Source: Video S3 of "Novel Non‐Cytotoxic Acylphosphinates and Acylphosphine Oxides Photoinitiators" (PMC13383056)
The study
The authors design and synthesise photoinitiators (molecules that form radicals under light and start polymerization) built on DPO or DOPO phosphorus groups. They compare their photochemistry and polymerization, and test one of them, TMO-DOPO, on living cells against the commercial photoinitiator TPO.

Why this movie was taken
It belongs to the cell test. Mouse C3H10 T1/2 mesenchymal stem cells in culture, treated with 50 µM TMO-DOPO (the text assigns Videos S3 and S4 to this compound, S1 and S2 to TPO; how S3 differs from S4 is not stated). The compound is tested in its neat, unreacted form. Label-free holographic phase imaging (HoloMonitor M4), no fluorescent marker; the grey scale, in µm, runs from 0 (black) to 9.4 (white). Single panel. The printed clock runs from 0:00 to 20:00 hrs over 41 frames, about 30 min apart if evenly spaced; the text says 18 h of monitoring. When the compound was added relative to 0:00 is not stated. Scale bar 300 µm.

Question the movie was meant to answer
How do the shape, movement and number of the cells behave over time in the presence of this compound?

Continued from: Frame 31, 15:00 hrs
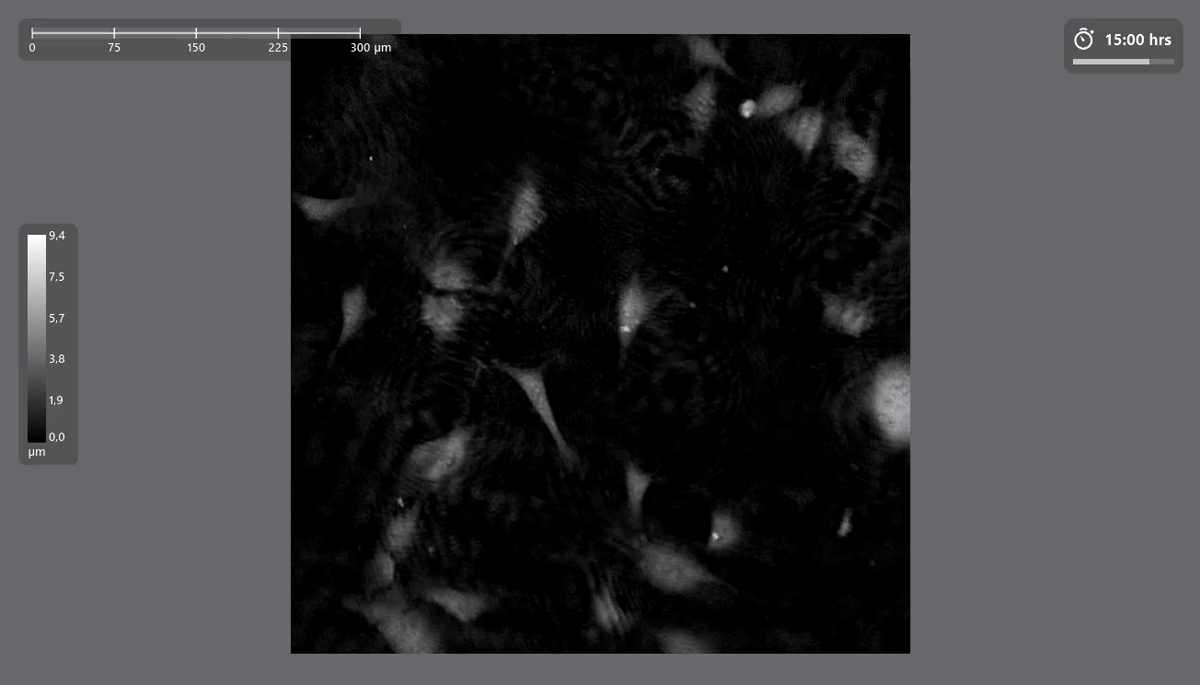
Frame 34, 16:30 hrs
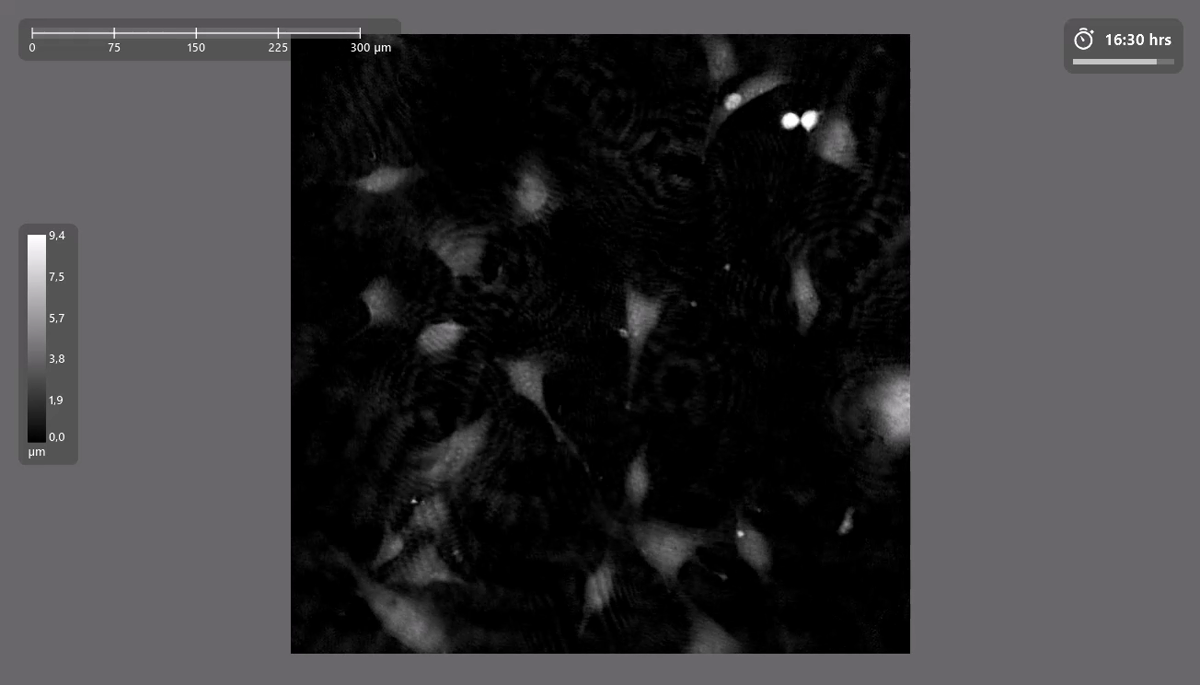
A cell in the upper-right cluster divides, the second clearly resolved cytokinesis in TMO-DOPO. It is still spread at 15:30, a saturated oval at 16:00, and two touching saturated lobes, each about 16 µm across, by 16:30. Fast rounding, chromosome segregation and actomyosin cleavage would explain this order; the equal lobes argue against blebbing, though re-spreading is still to come. The old dense body sits apart, on a neighbour that stretches into an arc, so it is not one of these daughters.

The central tailed cell narrows, then gathers its body at one end, leaving a long process that thins and beads. This could be a retracting rear or a leading extension that the body has yet to follow; the shape alone does not say. The two touching left-side cells move from about 35 to 80 µm apart, which fits contact repulsion, although late cleavage cannot be excluded. The earlier granule-bearing daughter now elongates too. The detached fragment stays put, weakening the idea that it crawls.

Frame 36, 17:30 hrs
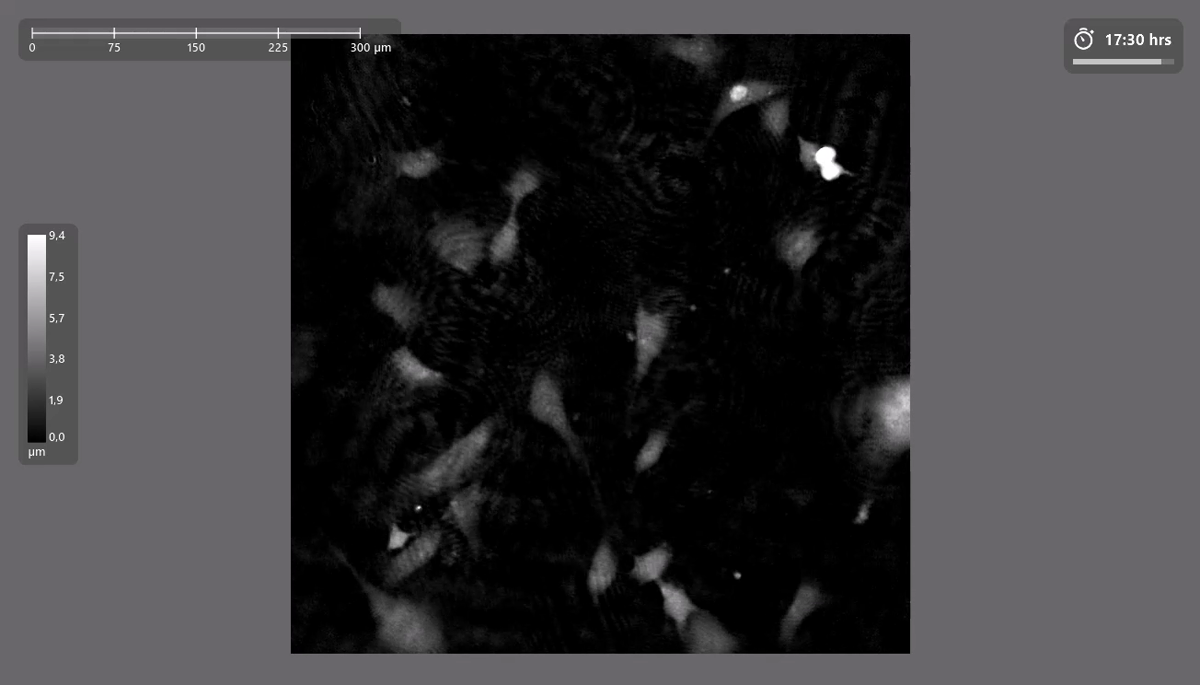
The culture enters a burst of cell division under TMO-DOPO. The upper-right daughters flatten and move apart, completing that division, and their flat neighbour then becomes a saturated two-lobed body by 17:30, probably in cleavage. An upper-left cell and a broad lower-centre cell are both spread at 16:30, yet paired saturated lobes by 17:00. By 17:30 each pair has become two flattening cells about 40 to 55 µm apart, the upper-left pair still joined by a narrow bridge. Rounding and furrowing thus fit within a single half-hour sampling gap, which argues against mitotic arrest in these cells. The clustering may be chance or partial cell-cycle synchrony.

The granule-bearing daughter compacts at 17:00, then re-spreads about 70 µm from its start, apparently leaving its granule behind.

The central cell's long process shortens, then re-extends as its body moves about 30 µm toward it, which favours a leading extension over a retracting rear. The old dense body persists undivided.

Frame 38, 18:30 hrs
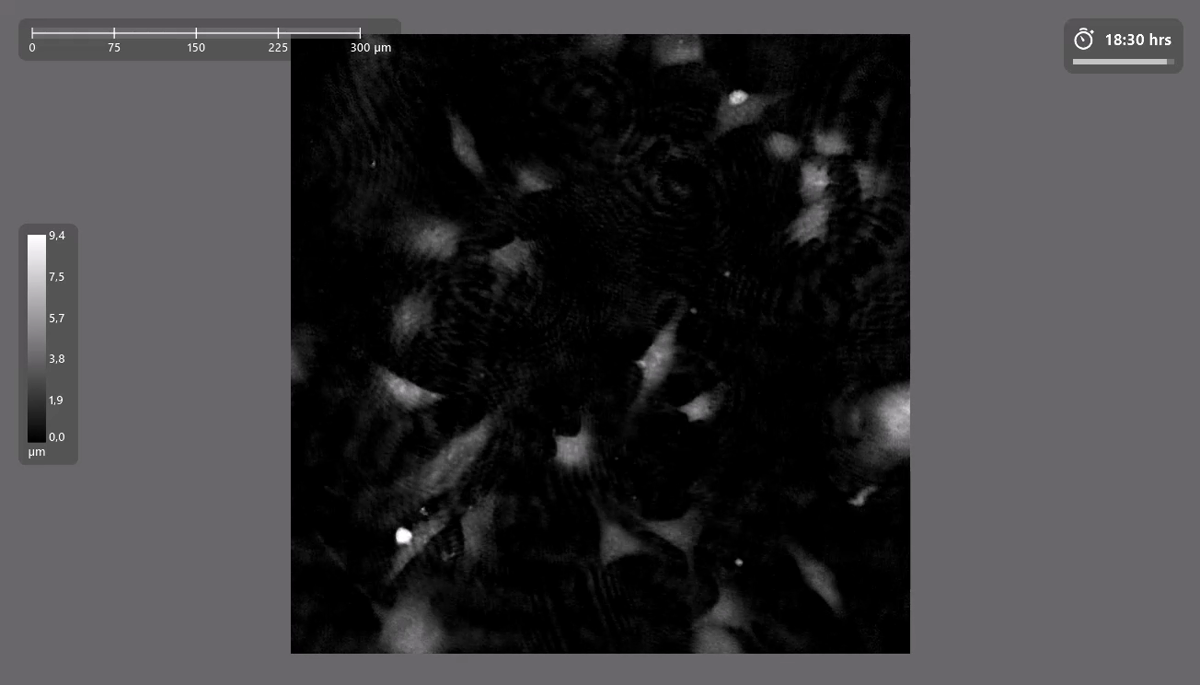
The three recent divisions move on into re-spreading under TMO-DOPO. The narrow bridge between the upper-left daughters is no longer visible by 18:30 and they sit about 70 µm apart, which fits abscission, though a very thin bridge could go unseen. One upper lower-centre daughter spreads into a broad triangular shape near a neighbour. The upper-right two-lobed body loses density unevenly, with one saturated body beside a flatter cell at 18:00 and only low cells by 18:30; this supports completed cleavage, although crowding hides which cells are the daughters.

The central tailed cell travels about 50 µm along its long process, which shortens ahead of it. The process was therefore a leading extension, and by 18:30 the cell has become compact and square.

A small lower-left cell contracts into a saturated sphere about 15 µm across. That is smaller than the earlier mitotic cells, so detachment or death rivals mitosis. The old dense body persists undivided.

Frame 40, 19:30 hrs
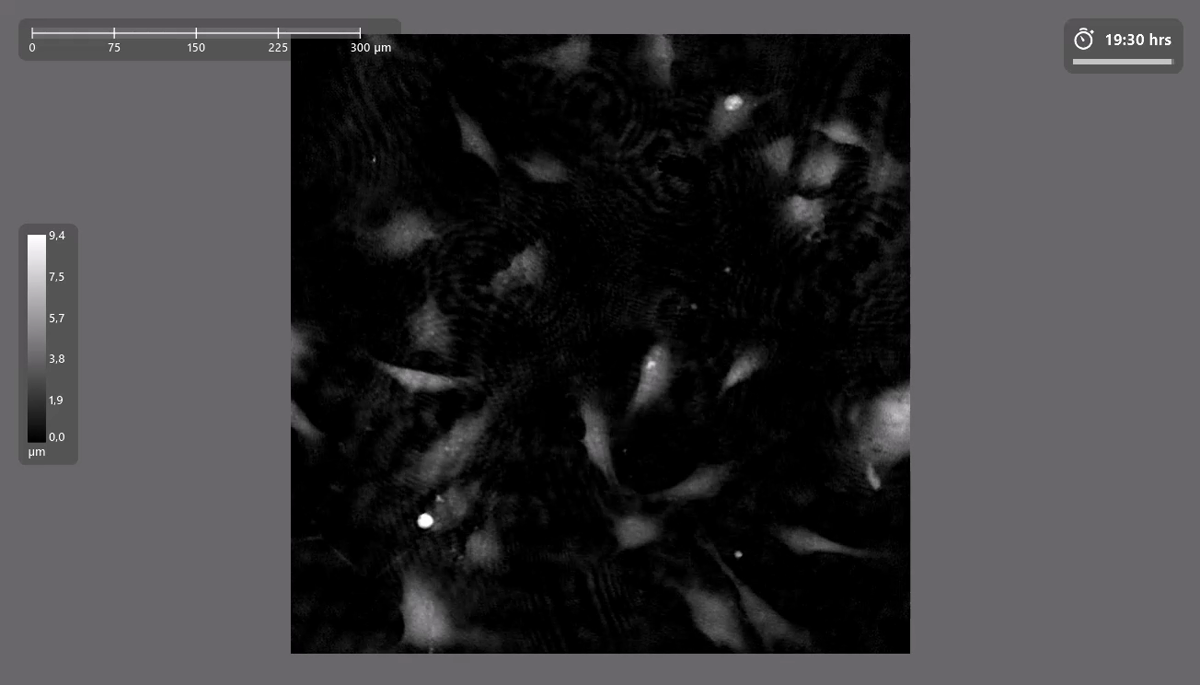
The cells return from the division burst to interphase spreading and crawling under TMO-DOPO, with no new rounding or cleavage between 18:30 and 19:30. The central cell, compact and square after following its process, draws out into a spindle with a tapering tail and begins to edge back, while the neighbours below separate, one stretching into an arc. A small cell to their right crawls about 50 µm, and the upper-right cells spread and re-elongate, so adhesion turnover and protrusion recover after mitosis.

The small saturated sphere at lower left stays about 15 µm across and undivided, shifting roughly 25 µm while the flat cell beside it shortens. Other cells here rounded and split within an hour, so a dead or detached cell carried by a neighbour is now likelier, though one such cell does not establish toxicity.

The old dense body persists on its contracting host. Roughly 30 cells now occupy the field, against 15 to 20 at first; divisions contribute, but so does immigration, including a new arrival at the left edge.

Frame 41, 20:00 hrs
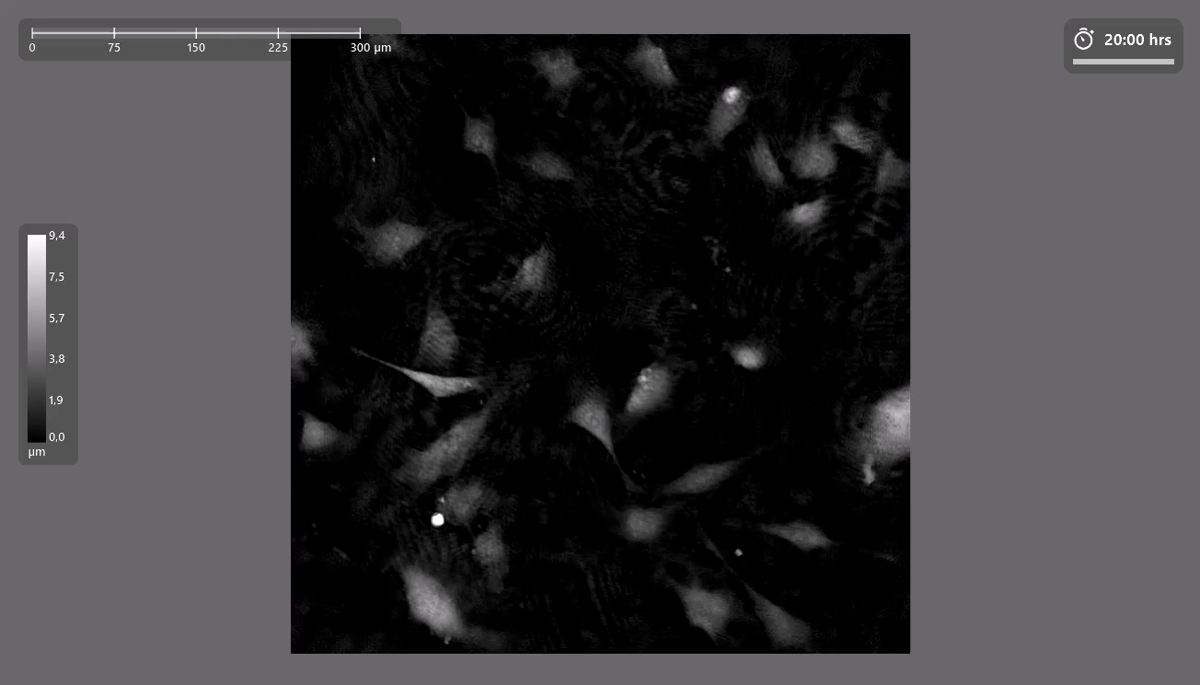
The cells end the recording still crawling and repolarizing in TMO-DOPO, with no new cleavage in this last half hour. The central cell shows this best: its front fans out as its body moves about 15 to 20 µm away from a thinning tail, consistent with actin-driven protrusion ahead and myosin-driven retraction behind. It now heads back the way it came, so it has reversed polarity. Its arc-shaped neighbour straightens and extends a fine process, and the newcomer at the left edge crawls fully into view.

The small cell right of centre shortens from a spindle into a denser oval. It is not saturated, so this may be early mitotic rounding or only retraction, and the movie stops too soon to tell. Both dense bodies remain undivided beside living cells. The lower-left one shifts only about 12 µm and shrinks from about 14 to 12 µm across, which fits a dying cell losing volume.

Over 20 h, resolved divisions, re-spreading daughters and lasting motility argue against acute, general toxicity at 50 µM. Without an untreated control here, slower growth or subtler stress cannot be excluded.

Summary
C3H10 T1/2 cells live by a cycle of attaching, spreading, crawling and rounding to divide, driven by integrin adhesions and actomyosin. Phase imaging reads this as flat, dim interphase cells and dense, rounded mitotic ones. In TMO-DOPO, most cells stayed adherent and kept repolarizing from 0:00 to 20:00. Probable mitotic rounding began at the lower-left edge at 6:00, where cells re-spread by 8:30 but cleavage was not resolved. The flat partner of a dense body probably divided next: it rounded at 8:00 and two flat cells spread in its place by 9:30 to 10:30. The first clear cytokinesis came near the lower centre: a spread cell at 12:00 was round by 12:30, two-lobed by 13:00 and two flattening daughters by 14:00. A burst followed between 16:00 and 17:30, with two divisions in the upper-right cluster and one each at upper left and lower centre, and the daughters re-spread by about 18:30 to 19:30. The dense body present from the start never divided, lost optical bulk from about 10:00 and was carried beside living cells. A second small sphere appeared at 18:30, persisted and shrank, probably dead or detached. The large cell stayed undivided whenever it was in view.

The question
The movie answers partly. Shape and movement are clear: cells alternate between spindle, polygonal and tailed forms and crawl throughout (compare 0:00, 7:30, 12:00 and 20:00), with no general retraction, blebbing or detachment. Division is also clear, at 12:30 to 14:00 and 16:00 to 17:30. Number is less certain: the field rises from about 20 cells to about 30, but cells also enter and leave, so this is not a proliferation rate. The companion TMO-DOPO movie (S4) agrees on behaviour, with crawling cells and dense two-lobed cells from about 7:30 onward, yet its count changes little (about 15 to 18). The two TPO movies (S1, S2) show what failure looks like here: cells round up within about 2 h, never re-spread and stay almost motionless to 20:00. The cells therefore tolerate 50 µM TMO-DOPO without acute, general harm, in contrast to the TPO fields. Few fields, no untreated control and an unknown addition time leave slowed growth and subtler stress unanswered.

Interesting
1. Resolved divisions cluster at 16:00 to 17:30. This could mean recovery from a plating or compound-induced delay, partial synchrony, or chance. In S4, two-lobed cells are spread from about 7:30 to 18:00, which weakens a delay caused by the compound and favours chance or local synchrony. The timing is clear, the cause uncertain. FUCCI reporters in many treated and vehicle fields, with known addition time, would separate these.

2. The old dense body stays with neighbouring cells for 20 h, through its flat partner's probable division (8:00 to 10:30). Around then its optical thickness summed over its area falls to roughly a third, with partial variation later. It is probably a corpse that leaks its content, or is engulfed and slowly digested; fibroblasts can engulf apoptotic cells as non-professional phagocytes [PMC5712531]. Persistence and dimming are well supported, its identity only moderately. Annexin V and propidium iodide, with a membrane label and a pH-sensitive dye, would test this.

3. The large cell, with vacuole-like spots, never visibly divides and travels little. It may be polyploid or senescent, or simply between divisions; being a single cell present from 0:00, it cannot be blamed on the compound. Confidence is low. DNA content, senescence-associated beta-galactosidase and lysosome or lipid dyes, compared with untreated cells, would help.

